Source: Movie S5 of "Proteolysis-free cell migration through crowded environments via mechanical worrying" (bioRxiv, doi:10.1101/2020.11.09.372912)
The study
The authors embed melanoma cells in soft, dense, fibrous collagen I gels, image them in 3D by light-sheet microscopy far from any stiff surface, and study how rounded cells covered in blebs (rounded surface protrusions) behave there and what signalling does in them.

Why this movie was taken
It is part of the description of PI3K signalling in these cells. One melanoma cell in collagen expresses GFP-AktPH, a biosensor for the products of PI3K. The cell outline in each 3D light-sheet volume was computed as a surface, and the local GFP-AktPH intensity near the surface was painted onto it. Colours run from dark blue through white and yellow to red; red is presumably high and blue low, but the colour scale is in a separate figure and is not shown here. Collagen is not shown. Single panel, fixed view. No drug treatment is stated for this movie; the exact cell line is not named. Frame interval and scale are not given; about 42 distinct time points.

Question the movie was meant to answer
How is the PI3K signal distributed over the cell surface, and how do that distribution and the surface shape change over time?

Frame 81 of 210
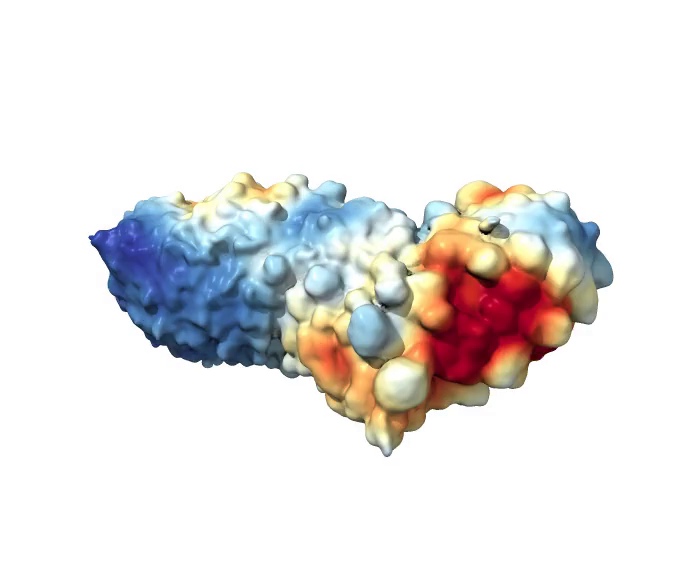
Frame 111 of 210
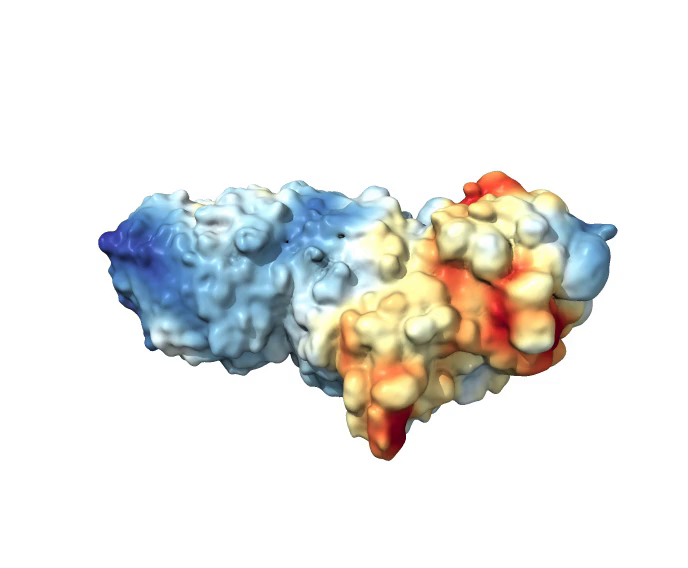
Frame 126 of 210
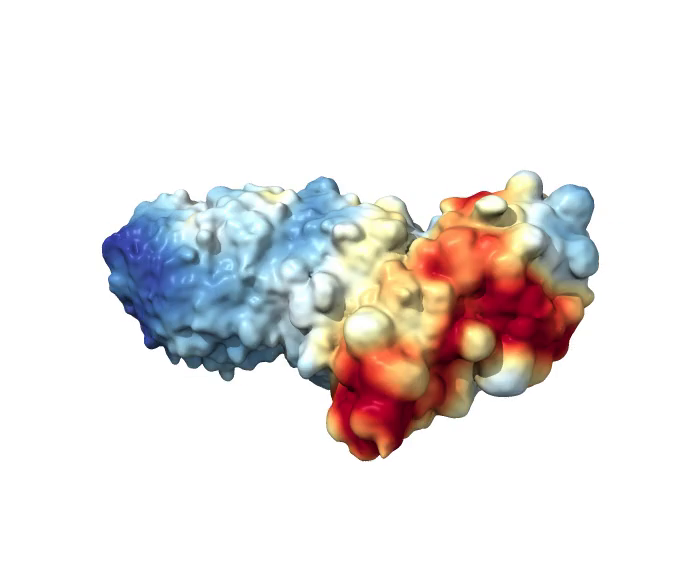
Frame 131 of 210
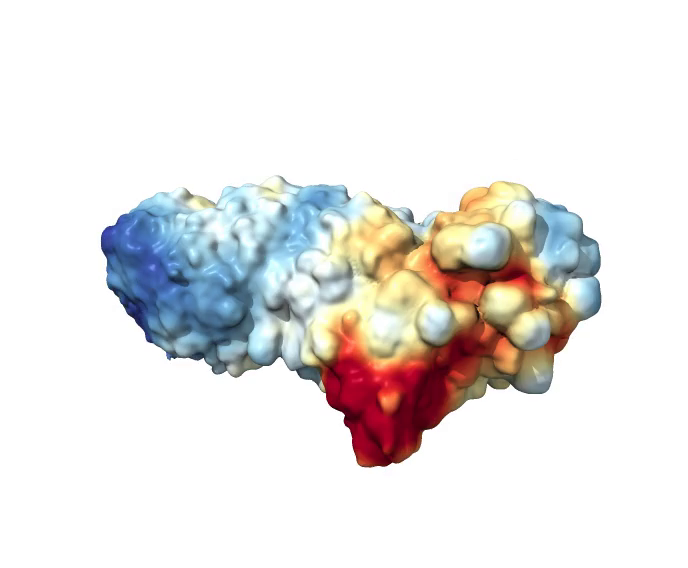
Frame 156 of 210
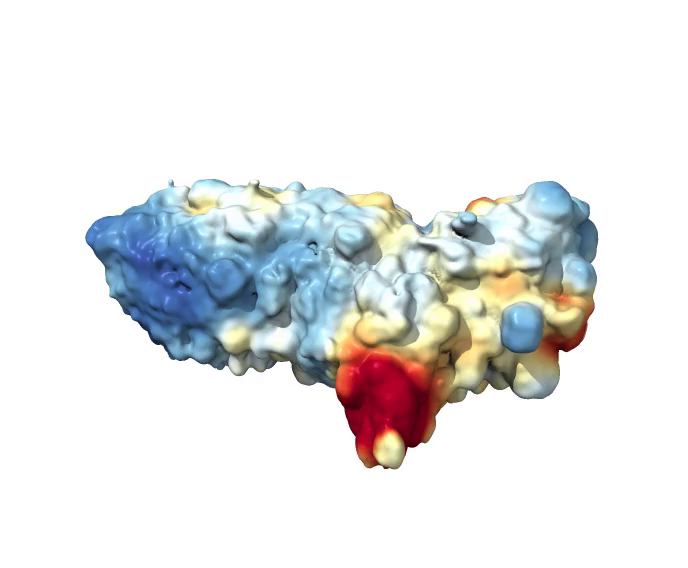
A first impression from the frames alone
Membrane with the strongest, most continuous PI3K signal becomes smooth or ridged instead of blebbed. When GFP-AktPH is most uniform, the membrane carries low humps or lengthwise ridges instead of round blebs. The patch does this at 81-94 and 191, and the lobe does it at 131-165, while neighbouring lower-signal membrane keeps blebbing. The notes explain smoothness mostly as blebs no longer diluting the signal. The ridged lobe suggests another reading: high PI3K could locally switch the cortex from pressure-driven blebs to Rac/Arp2/3-driven folds or a reinforced cortex. Known work links PIP3 to Rac activation, but actin is not shown here, so the switch is inference. The two readings are circular in this movie because blebs themselves read low.

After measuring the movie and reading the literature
Strong PI3K signal does not reliably smooth membrane
In one melanoma cell, surface that looks uniformly full of PI3K signal seems smoother than its blebbed neighbours, but with shape separated from colour it is nearly as bumpy, and the contrast probably comes mostly from blebs reading low in this map, which could not be tested directly.

The deciding tests, a plain membrane marker and F-actin alongside AktPH, cannot be run on these data. What follows concerns one cell and 42 time points; cause is untested.

The first reader saw the reddest, most continuous PI3K membrane as smooth or ridged and proposed that PI3K switches blebs into Rac-driven folds. Part of the picture is real. With colour stripped out, low crowded humps are clear at 3 of the 5 named patch time points, and one lobe carries lengthwise ridges at frames 133-158, while round blebs stand nearby. But at frames 128 and 198-206 equally red membrane carries round blebs.

As a rule it fails. Bleb-scale roughness does not fall with signal (rho +0.18); uniformly red windows are 1.18 times as rough as low-signal front (1.09-1.26). The five patch episodes do not differ in roughness from other times (p=0.85), and 15% of circular shifts match the lobe's ridging. No lag appears. The measure responds: blurring blebs cuts it to 34-44%. Some results lean the other way: uniform red is 7% smoother than red with low spots (0.86-0.995), partly by definition; 23 fully red outline windows are smoother; fine texture falls slightly with signal.

The likeliest reason, about 60% and inferred, is how blebs read. In a raw section of another cell, blebs are dim and the membrane between and under them is bright (Movie 3), and painted values average interior voxels within 1-2 um. Inflated blebs would dilute the signal and collapsed membrane would concentrate it. Against this, the values were depth-normalised to limit such artefacts, the match of low spots to bumps is weak though positive at 41 of 42 time points, and across 34 cells large blebs carry more signal than small ones (Fig. S7b). Bleb dimness could be true low PIP3, as reported at leader-bleb tips (PMC13364714).

The paper's interventions oppose the switch: Rac1 or Tiam1 activation enlarges round blebs; PI3K activation enlarges and inhibition shrinks them without changing number; in Movie 7 the cell smooths as PI3K falls. One lead survives, in one cell: in Movie 6 rings give way to bright folds about 5.5 minutes into illumination and for minutes after it, but the unlit side loses blebs too. PIP3-driven lamellipodia are known in neurons.

The source paper does not mention smooth red membrane. I judge the finding mainly a readout effect, with about a 10% chance of a true bleb-to-fold switch.

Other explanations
1) High PI3K switches cortex to Rac/Arp2/3 folds (about 10%). Needs actin and local activation with 3D shape: not available for this cell. For: lobe ridges; the 23 fully red outline windows are smoother; in Movie 6 bright folds appear by f460, about 5.5 min after light onset at f121, and persist after light-off near f496. Against: roughness does not fall with signal over the front, 5 patch episodes show no drop, no lag; Rac1 and Tiam1 activation enlarge round blebs (Fig. 4J,L); PI3K activation enlarges blebs about 60% and inhibition shrinks them with number unchanged (Fig. 3L,M). In Movie 6 the unlit left side also shows fewer blebs by eye and its mean signal fell from 16.8 to about 10.
2) PIP3 truly is lower on blebs, without any switch of cortex (about 15%). For: PMC13364714 reports low PIP3 at the tip of melanoma leader blebs. Not separable here without a membrane marker.
3) Lobe is a matrix-guided protrusion with ridges set by collagen (about 10%). For: persistent pointed protrusion reaching y=530 late. Collagen not shown; untested.
4) Segmentation: the two-level surface uses a blurred interior plus thresholded surface image, probably of the same channel (inferred); bright signal could fill clefts between blebs (about 5% as main cause). Mild support: fine texture falls slightly with signal, rho -0.12.

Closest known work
Nearest opened: the source preprint (10.1101/2020.11.09.372912), same probe and approach: PI3K-Rac-Arp2/3 makes blebs bigger; no smooth state. Next: PMC13364714 (opened at passages), melanoma leader blebs with PIP3 and Rac1-GTP high at rear and low at tip, Rac activation at the tip stalls elongation; same low-at-bleb-tip pattern, but single confined leader blebs. PMC8355319 (opened at passages): AktPH enriched in macrophage ruffles, with a separate membrane marker that Movie 5 lacks; no bleb switch in the passages read. PMC3737352 (opened at passages): optogenetic PIP3 is sufficient for filopodia and lamellipodia in neurons. Abstract only: PMC8042924 (optogenetic Rac1 ruffles), PMC4072770 (Arp2/3 inhibition gives amoeboid-like protrusions, the converse), PMC4552846 (inositol lipids and blebbing in Dictyostelium). Left as new: at most a bleb-to-fold change at very high PI3K in melanoma, seen on one lobe and in one photoactivated cell, cause untested.

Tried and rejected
Roughness by scale with raw and highlight-corrected shading; shading coherence as ridge index; silhouette curvature; lag correlations; permutation of named episodes; circular shifts for the lobe. A ring detector on Movie 6 was discarded: its marks fall inside the cell body as well as on blebs. Shading is a proxy for mesh curvature; meshes are not available. Movies 3, 6, 7, 9 and 10 were judged by eye for shape. Inter-bleb-only signal was approximated by a window's 80th-90th percentile, which saturates at the clipped red end.

